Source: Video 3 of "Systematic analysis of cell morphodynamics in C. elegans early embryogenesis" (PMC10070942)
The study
The authors film 52 C. elegans embryos in 3D for 2 h from the two-cell stage (a stack every 30 s, optical sections 0.5 µm thick), with nuclei labelled by GFP and cell membranes by mCherry. Software segments every named cell, measures its shape and volume, and detects which cells touch.

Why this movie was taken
It is a by-eye check of one cell pair, ABplap and ABplpp, in one embryo, made while the authors studied how reproducible cell-cell contacts are between embryos. No perturbation is described. Single panel. Green outlines the cells; this is presumably the membrane (mCherry) signal shown in green, though the paper does not state the display colour. The solid red areas are the regions of ABplap and ABplpp, coloured by the authors; they are not a fluorescent reporter. Both cells share the same red, so colour does not tell them apart. No clock or scale bar is visible in the first and last frames, and it is not stated whether the optical section changes during playback.

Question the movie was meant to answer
Where are the two red cells in this embryo, and what is their spatial relationship over time?

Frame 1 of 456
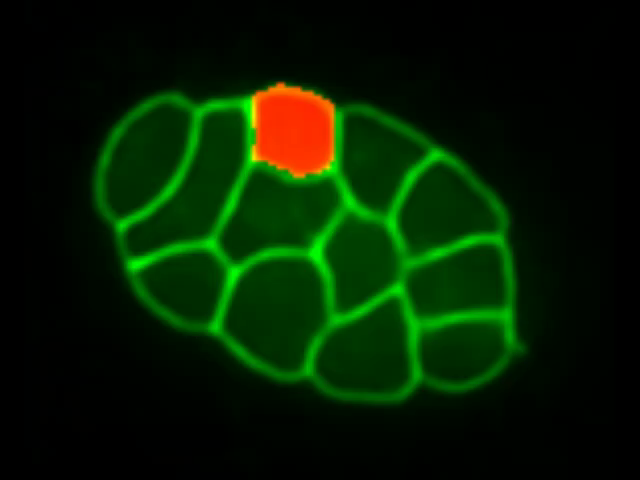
The system is an early C. elegans embryo, in which an invariant lineage and confinement by the eggshell place each named cell among largely predictable neighbours. ABplap and ABplpp are cousins, the posterior daughters of sisters ABpla and ABplp, descended from the left-side blastomere ABpl. From other work, cadherin adhesion, actomyosin tension and oriented divisions set the contacts between such cells, and those contacts matter because Notch ligands and other membrane-bound signals pass only between touching cells. The movie asks where these two cousins lie in one unperturbed embryo and whether they meet.

The embryo is already multicellular and tightly packed: about twelve membrane-outlined profiles share this section, consistent with the roughly 24–28-cell period in which both cousins normally exist. Most borders are shared and meet at three-way junctions, as expected of adhesive cells under cortical tension. One marked region is visible, probably a single cousin, though the opaque fill could hide an internal border. It has a free outer surface and touches an unmarked cell on each flank and one beneath. The other cousin is either outside this section or not yet born, since sister lineages need not divide at exactly the same time, so its absence does not establish separation. Nothing here identifies which cousin this is or the body axes.

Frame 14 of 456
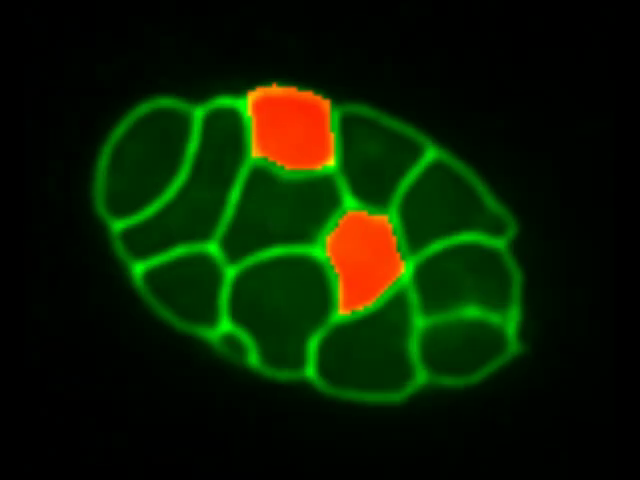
Both marked cousins now appear in this section, and they do not touch here. The second is enclosed on all sides by neighbours in this plane, so I call it the interior cousin, while the first keeps its free outer surface. Enclosure in one section need not mean burial: the 26-cell embryo is essentially a single layer with every cell at the surface (PMC3583717), so this cousin probably reaches the surface at another depth. Two unmarked cells meet between the cousins along a short border running from the first cousin's inner corner to the second's top. Shrinkage of that border would bring them together, but it has not clearly shortened.

The second cousin did not move in: the same outlined cell was already there, unmarked. Perhaps this profile was its mother, ABpla or ABplp, until a division out of this plane left the named daughter in place, or its marking simply started late; no cleavage is visible. At the embryo's margin, a small rounded profile appears and indents a large cell, either another cell or a polar body pressing in, or a change in optical section.

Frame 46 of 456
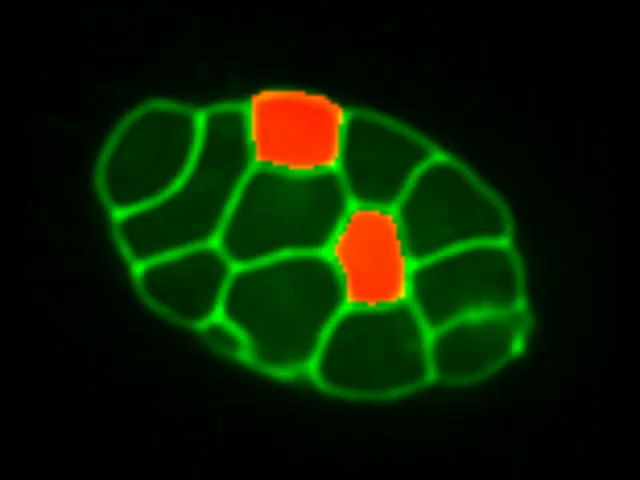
The cousins stay apart in this section while the interior one changes its contacts. The short border between the two unmarked cells separating them keeps about the same length, so this packing shows no sign of bringing the cousins together here.

On its far side, the interior cousin replaces its tapered, oblique end with a blunt one and gains a short side contact with a neighbour it previously met only at, or close to, a four-cell corner. Such a corner is mechanically unstable, and unequal cortical tension probably resolved it into this new edge, much of it midway through the interval. The cell beneath the cousin becomes more symmetrical, and its bent border with the large cell beside it straightens, consistent with local relaxation. A small shift in optical section could produce part of this.

The outer cousin only broadens slightly, and neither cousin divides. The small marginal profile persists, which makes a brief sectioning artefact less likely, but its identity remains unclear.

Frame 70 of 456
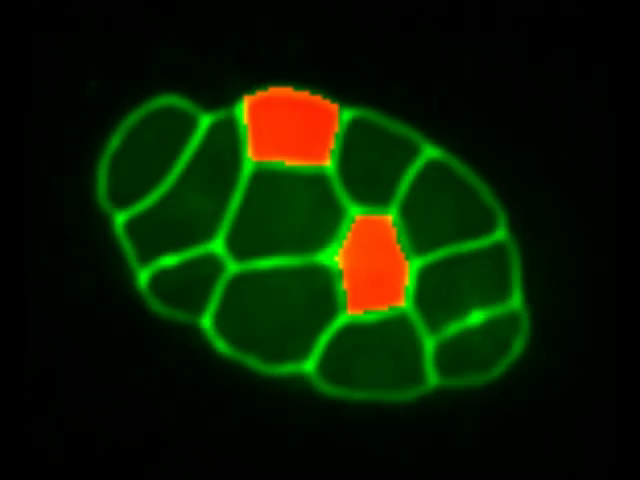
The cousins remain separated in this section while the cells around them relax toward straighter, more balanced contacts. The short border between the two intervening cells has not shrunk, and may be slightly longer, so there is still no neighbour exchange bringing the cousins together. The interior cousin keeps its surrounding neighbours and becomes more evenly hexagonal.

The outer cousin loses its inward bulge against the cell beneath as their border flattens, while its free surface domes slightly outward. The cell at the narrow end nearest it also stops bulging into its neighbour, and their curved border gradually straightens. A flatter border suggests that pressures on its two sides are evening out, perhaps as cortical tension changes between divisions; neither cousin divides.

The small marginal profile vanishes early, leaving the large cell with a smooth outer edge. Its abrupt loss, alongside changes at the opposite margin, suggests that it left the section through embryo movement or refocusing, so I gave its earlier persistence too much weight.

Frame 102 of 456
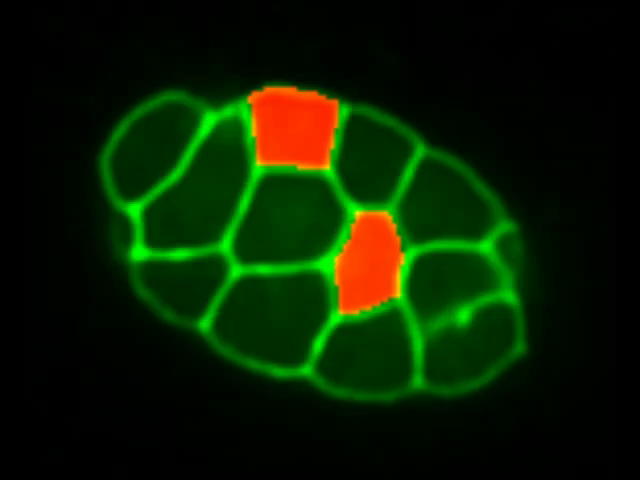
The cousins remain apart in this section while the packing around them keeps adjusting. The two intervening cells still share their short border, perhaps slightly shorter now but not collapsing toward a neighbour exchange. The interior cousin keeps its neighbours but loses the even hexagonal form noted earlier: from about midway its lower end becomes oblique again, so that symmetry was transient. Unequal cortical tensions or a slightly different depth could tilt this end. The outer cousin narrows a little, and neither divides.

Two cells at the narrow end nearest the outer cousin gradually turn their curved border into a bent one, so the straightening described earlier does not persist. Late on, small dim profiles appear at opposite margins, probably neighbouring cells entering as the embryo or section shifts. Beside the second cousin's far side, the border between two marginal cells fades at its inner end. Its persistent bright spot may be a midbody remnant, but the fading could simply reflect an obliquely cut membrane rather than cell fusion.

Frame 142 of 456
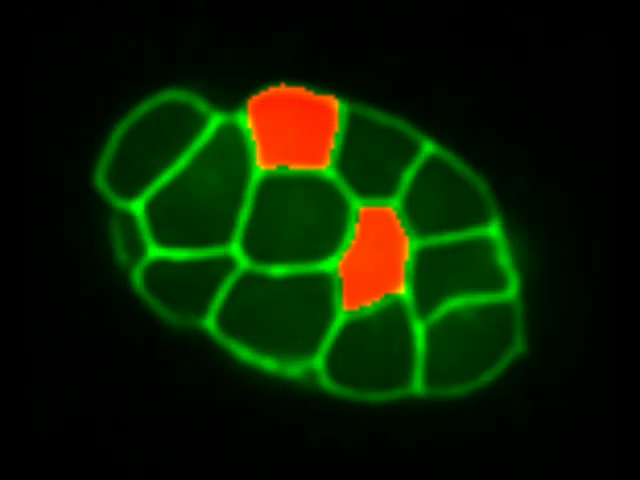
The cousins stay apart while two of their neighbours begin to round up. The cell beneath the outer cousin loses its sharp corners, mainly in the second half of the interval, and now bulges into the interior cousin's upper flank, making that side concave. The cell beneath the interior cousin also rounds at its outer corners. In animal cells, rising cortical tension rounds cells before division, so these may be entering mitosis, but no nuclei or furrows are visible to confirm it. The border between the two intervening cells remains, perhaps slightly shorter, and neither cousin divides.

On the interior cousin's far side, the faded border soon becomes continuous and reaches a clear three-way junction, showing two separate cells. Its bright spot largely fades, which favours a fold or obliquely cut membrane over the midbody remnant I suggested. At the narrow end nearest the outer cousin, the bent border straightens again, mostly midway, so that boundary still fluctuates. One small marginal profile disappears while the opposite one persists, suggesting a slight embryo or section shift.

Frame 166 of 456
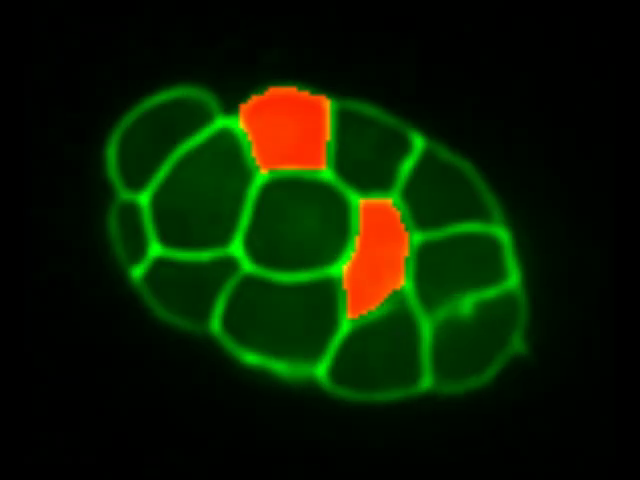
The cell beneath the outer cousin keeps rounding up, and its softer neighbours yield to it. Its lower border, nearly flat before, gradually bows into the cell below, while its bulge keeps the interior cousin's flank concave. That cousin becomes a longer, curved profile with a more tapered, oblique lower end. This continued rounding fits rising cortical tension before mitosis, but no furrow appears. The large cell at the narrow end also becomes more convex, bending its border with the end cell, so it may be stiffening too.

The short border between the two intervening cells survives at nearly the same length, so the cousins still do not meet here, and neither divides. The cell beneath the interior cousin regains straighter sides and angular corners, weakening my suggestion that it was entering mitosis.

On the interior cousin's far side, a bright spot reappears with a short spur on the marginal cells' continuous border. A membrane fold is likely, but a midbody remnant remains possible.

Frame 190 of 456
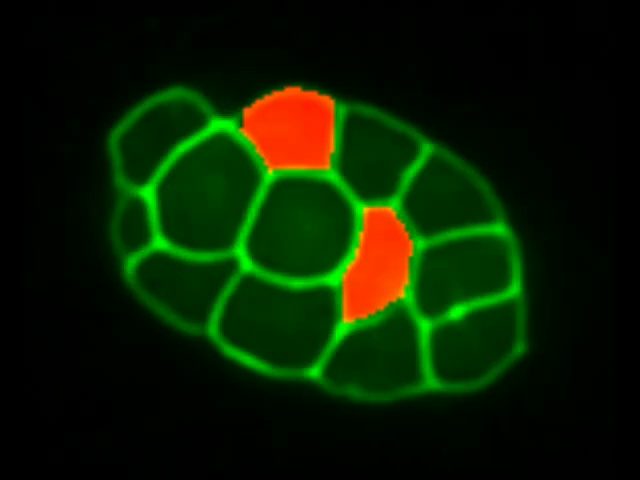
A second cell now rounds up beside the first, and the outer cousin yields to it. The large cell near the narrow end becomes more convex along several borders: its lower border bows outward, and its flank pushes obliquely into the outer cousin, mostly late in the interval. The end cell beyond it becomes flatter and more angular. The cell beneath the outer cousin also stays rounded and bows deeper into its lower neighbour. Both rounding cells show a faint central haze, perhaps from the mitotic apparatus or out-of-focus membrane. The pair may be approaching mitosis, but neither has a furrow. If each new image is one 30 s stack, this is only about 11 min after the interior cousin was first marked. The cousins' own AB generation takes about 26–31 min in the authors' companion movie of complete cell cycles, so the pair more likely belongs to another lineage.

The short border separating the cousins is slightly longer, further from the collapse that would bring them together here, and neither cousin divides.

On the interior cousin's far side, the spur condenses into a bright spot, then flattens along the marginal cells' border. This fits a membrane fold being drawn into the junction, although a midbody remnant remains possible.

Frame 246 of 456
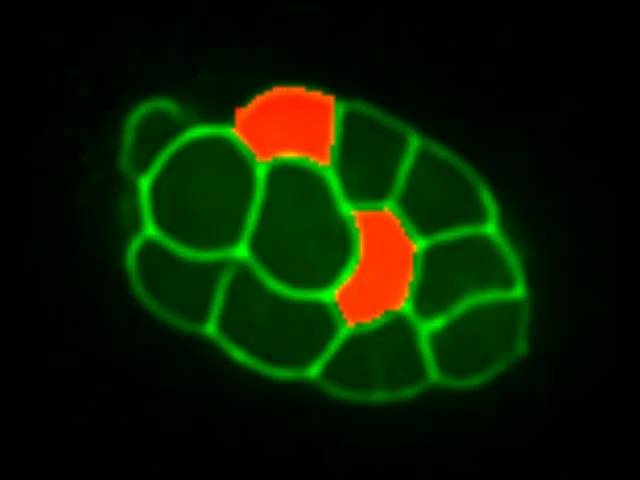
The cell beneath the outer cousin now elongates after its long rounding, and both cousins give way to it. For most of the interval it stays rounded; then, abruptly at the end, it lengthens, its upper end domes into the outer cousin's previously flat base, and its flank presses the interior cousin into a deeper crescent. Elongation following rounding fits anaphase, when spindle poles separate, and strengthens the case for mitosis. Yet no furrow or nuclei are visible, so squeezing by the neighbouring rounded cell remains possible.

That large neighbour gradually becomes nearly circular, consistent with its own mitotic rounding. Beyond it the end cell's profile shrinks and the small cell at that end fades, probably displaced by it or leaving the section.

The short border separating the cousins tilts but keeps about the same length, so they still do not touch here, and neither divides. On the far side, the bright spot reappears and then flattens again into the marginal cells' border, which is left slightly wavy, still favouring a membrane fold.

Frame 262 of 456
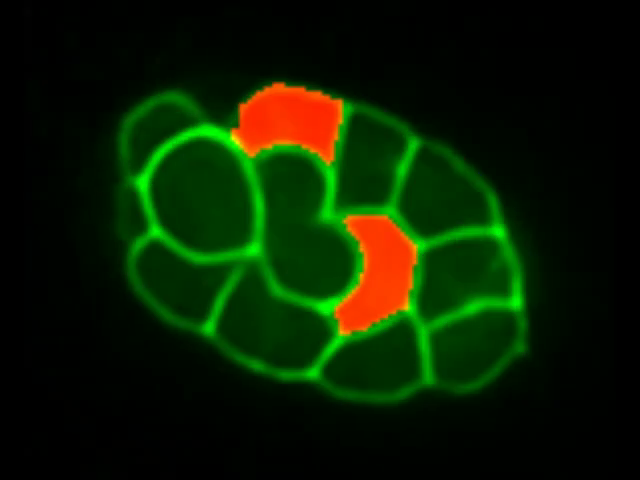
The cell beneath the outer cousin has begun cytokinesis: a cleavage furrow cuts in from the flank shared with the interior cousin and the other intervening cell. The elongated cell is first only notched there, then the furrow deepens into a sharp cleft between two rounded lobes. This makes anaphase the better reading of its earlier elongation and neighbour squeezing an unlikely one. A contractile actomyosin ring probably drives the cut. The opposite flank, against the large rounded neighbour, stays smooth, so ingression is one-sided in this section, as is common in C. elegans embryos. The lobes remain joined.

The furrow pulls the nearby three-way junction inward, and the short border separating the cousins turns steeper but persists. The upper lobe indents the outer cousin's base, while the lower lobe keeps the interior cousin a crescent. The cousins still do not touch here, and neither divides.

The large neighbour stays rounded without a furrow, so its division, if coming, lags. The end cell's profile expands again, so its shrinkage was temporary.

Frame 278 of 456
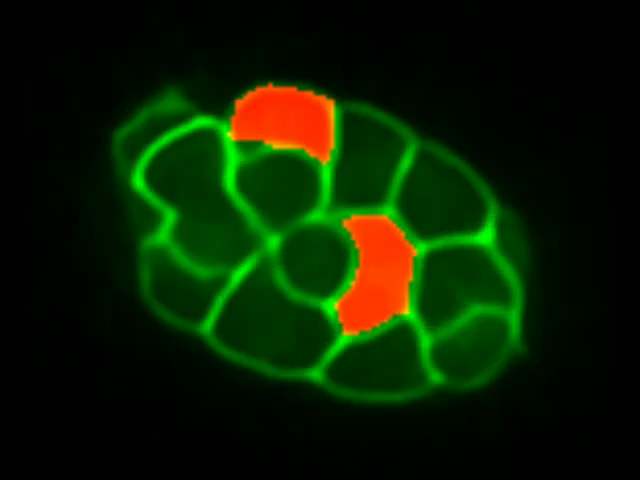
The cell beneath the outer cousin completes its partition in this section, and its large neighbour follows into cytokinesis. In the first cell the furrow crosses to the far flank, leaving a continuous membrane between two daughters, although a midbody bridge could persist at another depth. The large cell first stretches from round to a long box, probably in anaphase, and then a notch cuts in from its outer flank. This confirms that its earlier rounding was mitotic and that it divides slightly later.

The division also splits the mother's contacts here: one daughter sits beneath the outer cousin, while the other rounds up inside the interior cousin's crescent. The undivided intervening cell now borders both daughters, so the cousins stay apart, and neither divides. Both daughters, the large cell and the cell below nearly meet at one four-cell corner, which may soon resolve.

A small unmarked wedge beneath the outer cousin is probably part of that cousin missed by the segmentation, but could be another cell's edge.

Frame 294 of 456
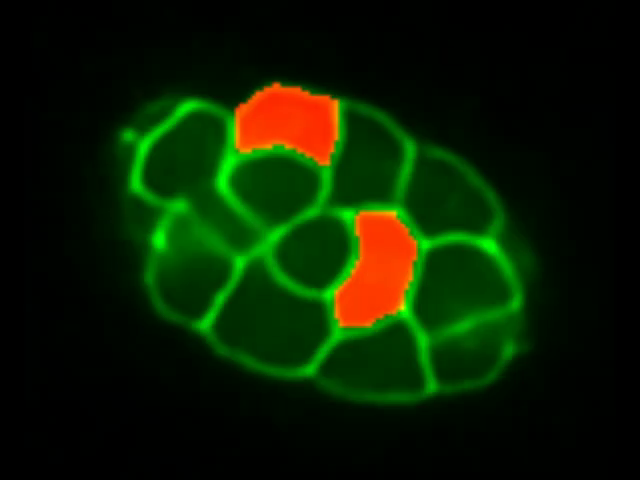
The large cell's cytokinesis advances, although this section does not show it finishing. Its outer furrow cuts further inward, mostly in the first half, while the corner of the neighbouring upper daughter juts toward it, so only a narrow neck joins the two lobes. The lower lobe shrinks to a hazy strip beside that daughter as the marginal cell below expands into its place. Its diffuse lower border looks like an obliquely cut membrane, so this lobe is probably leaving the section along a tilted division axis rather than losing volume; embryo shift could contribute.

The upper daughter of the earlier division broadens into a lens, and the outer cousin's base arches over it. The cousin's marking now fills the former wedge, supporting a segmentation miss. The near-four-cell corner has not clearly resolved.

The cousins stay apart and undivided. On the interior cousin's far side, a spur reappears on the marginal border, then vanishes as the border straightens, again favouring a fold.

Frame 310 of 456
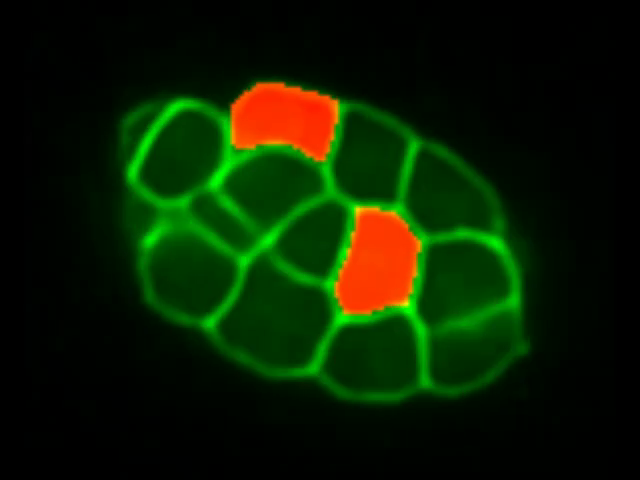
The large cell completes its partition in this section, and the earlier division's daughters relax, letting the interior cousin regain its shape. First a faint, then a continuous membrane closes the neck, leaving an oval upper daughter and a narrow strip beside the neighbouring lens-shaped cell. The strip's hazy lower border sharpens and the profile persists, so my suggestion that it was leaving the section was wrong; most of that daughter may lie at another depth. A midbody bridge could persist out of section.

The lower daughter of the first division loses its roundness, mostly in the second half, becoming an angular wedge with a straighter flank. The interior cousin widens from a crescent to a nearly polygonal profile, probably because cortical tension falls after cytokinesis and adhesion flattens the contacts again.

The gap between the cousins keeps about the same width, still filled by the intervening cells, and neither cousin divides. The near-four-cell corner remains unresolved.

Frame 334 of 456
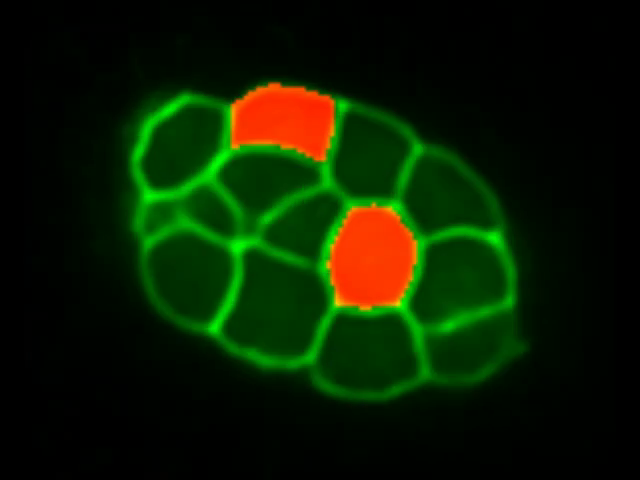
The interior cousin now begins to round up, reversing its earlier yielding. Its flank toward the first division's daughters changes from slightly concave to convex, most clearly late in the interval, and presses into the lower daughter. Rising cortical tension before mitosis would explain this, although the softening of that daughter, whose border with the cell below straightens, could also let it expand. No furrow is visible.

The near-four-cell corner resolves at last. The upper daughter extends a narrow tail, mainly midway, and gains a short contact with the cell below. This separates the strip-like daughter of the large cell from the lower daughter, a local neighbour exchange probably driven by unequal junctional tension after cytokinesis. That strip broadens into a wedge, while haze at its outer end sharpens into a border enclosing another small profile, probably a neighbour entering the section.

The outer cousin's base flattens slightly. The intervening cells' short border persists, so the cousins still do not meet here.

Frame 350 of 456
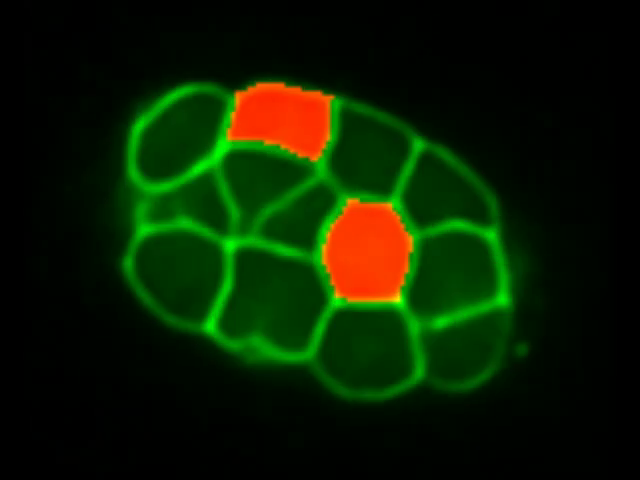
The end cell beside the outer cousin probably rounds up, while the interior cousin keeps the plump, convex shape it has gained. The end cell's angular outline becomes a smooth oval bulging into its neighbours, consistent with rising cortical tension, although an embryo shift could contribute; no furrow is visible. The interior cousin's top and bottom contacts look flatter and its profile nearly hexagonal, but it stays as large and as compact as before. Its rounding has therefore neither advanced much nor reversed, so early mitotic rounding and simple release by softened neighbours both remain possible.

The upper daughter's tail widens against the cell below, stabilizing the recent neighbour exchange. Beside it, the border that seemed to enclose a small neighbour fades, so that profile may have been a fold or obliquely cut membrane of the strip-like daughter.

The cell below develops a small inward kink in its free surface, probably a membrane fold or a neighbour pressing in; a furrow is less likely without elongation. At the opposite end, a marginal cell loses its pointed tip and a separate speck lies outside, perhaps a membrane fragment or polar body. The cousins remain apart and undivided.

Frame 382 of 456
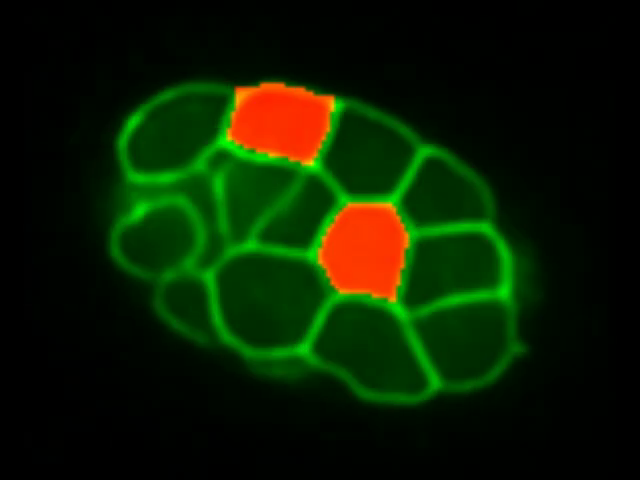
The marginal cell at the narrow end, next to the strip-like daughter, divides while the cousins stay apart. It first stretches along the margin, then a notch cuts in from its free surface and, soon after, membrane separates two profiles. As in the earlier divisions, the cut starts on one flank, fitting anaphase elongation followed by one-sided contractile-ring ingression. One daughter is round and the other smaller here, but one section cannot show whether their volumes differ. The strip-like daughter of the large cell yields, filling the gap around the round one.

The neighbouring cell, which had the kink, loses it early and later becomes rounder, so the kink was no furrow; this cell may now be approaching mitosis. Late on, the cell beneath the interior cousin elongates obliquely, its free surface dips and the cousin's base tilts. That could be early anaphase or passive deformation.

The end cell lengthens without a furrow. The short border separating the cousins persists, slightly longer, and neither cousin divides.

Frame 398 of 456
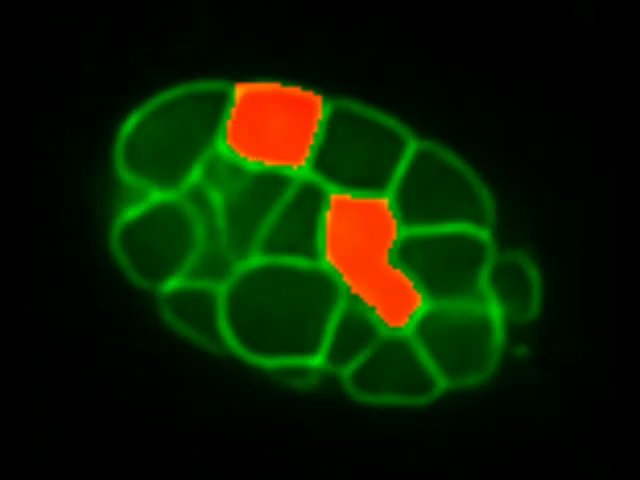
The cell beneath the interior cousin divides, confirming that its earlier oblique stretching was anaphase. A furrow cuts in from its dipped free surface and, by the end, a membrane separates two daughters, another one-sided cut in this section.

The interior cousin meanwhile lengthens into the space above the daughters. Its lower end gains an edge with the lower marginal cell on its far side, replacing that side neighbour's small contact with the dividing cell. The cousin then bends abruptly around the bulging neighbour. It could be yielding to these shape changes, but its elongation and one-sided waist fit its own anaphase and early furrowing at least as well. The gap separating the cousins narrows by about a fifth, yet they still do not touch here. The outer cousin, previously broad, becomes nearly square, perhaps rounding as its own division approaches or relaxing as its neighbours shift.

At the narrow end, the end cell and the round daughter come together, closing the strip-like daughter's outlet to the margin. Opposite, a small outer profile appears and the adjacent marginal cell dents, perhaps a polar body or another cell entering the section.

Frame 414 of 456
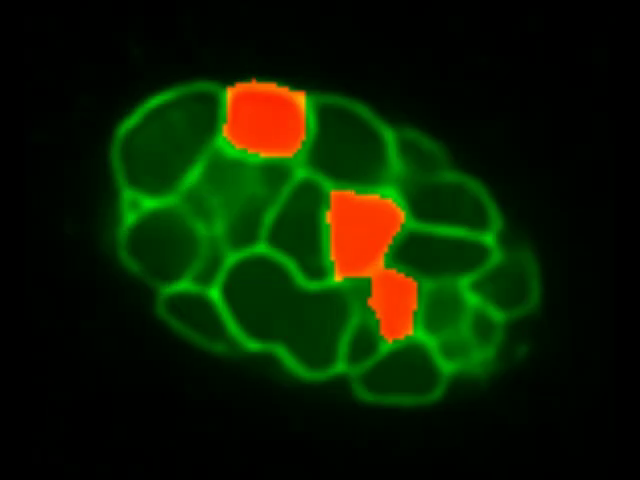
The interior cousin is itself in cytokinesis: its one-sided waist becomes a cleft on both flanks early on, leaving two lobes joined by a narrow neck. Its earlier elongation was therefore probably anaphase rather than yielding. A contractile ring probably drives the cut. The authors' marking still covers both lobes and hides whether membrane crosses the neck. The upper lobe is larger here, but one section cannot compare volumes.

Its neighbours divide almost together, as expected of a similarly timed cohort. The upper marginal cell on its far side dips at its free surface, then separates into two profiles. The large rounded cell below suddenly elongates late, with notches on opposite flanks, confirming its approach to mitosis; this furrow is two-sided in section. The lower far-side marginal cell breaks into hazy small profiles, perhaps dividing or leaving the section.

The outer cousin stays undivided, though its profile begins to shrink late in the interval. The gap to the dividing cousin is still narrow early on but then reopens to about its earlier width, so the closer approach was brief and produced no contact here.

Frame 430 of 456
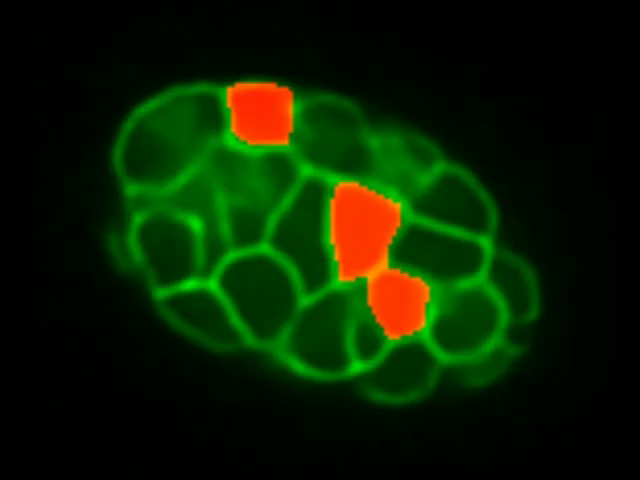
The large cell below completes its partition in this section, and the interior cousin looks close to doing the same. In the large cell, the paired notches deepen first, with the first division's lower daughter wedging its tip into the cleft. Continuous membrane then separates two daughters, though a midbody bridge could persist out of section. In the cousin, the lower lobe widens and rounds while the neck stays pinched. A faint band across the neck may be membrane beneath the authors' marking, so separation remains unproven.

The unmarked cell between the cousins probably joins this division cohort. Its free surface dents, and it then gives way to a smaller oval beside a hazy region, although a depth shift could also produce this. The broken-up far-side marginal cell is replaced by a clear round profile, perhaps a daughter.

The outer cousin's profile shrinks without a furrow, probably because less of it lies in the section. The cousins still do not touch here.

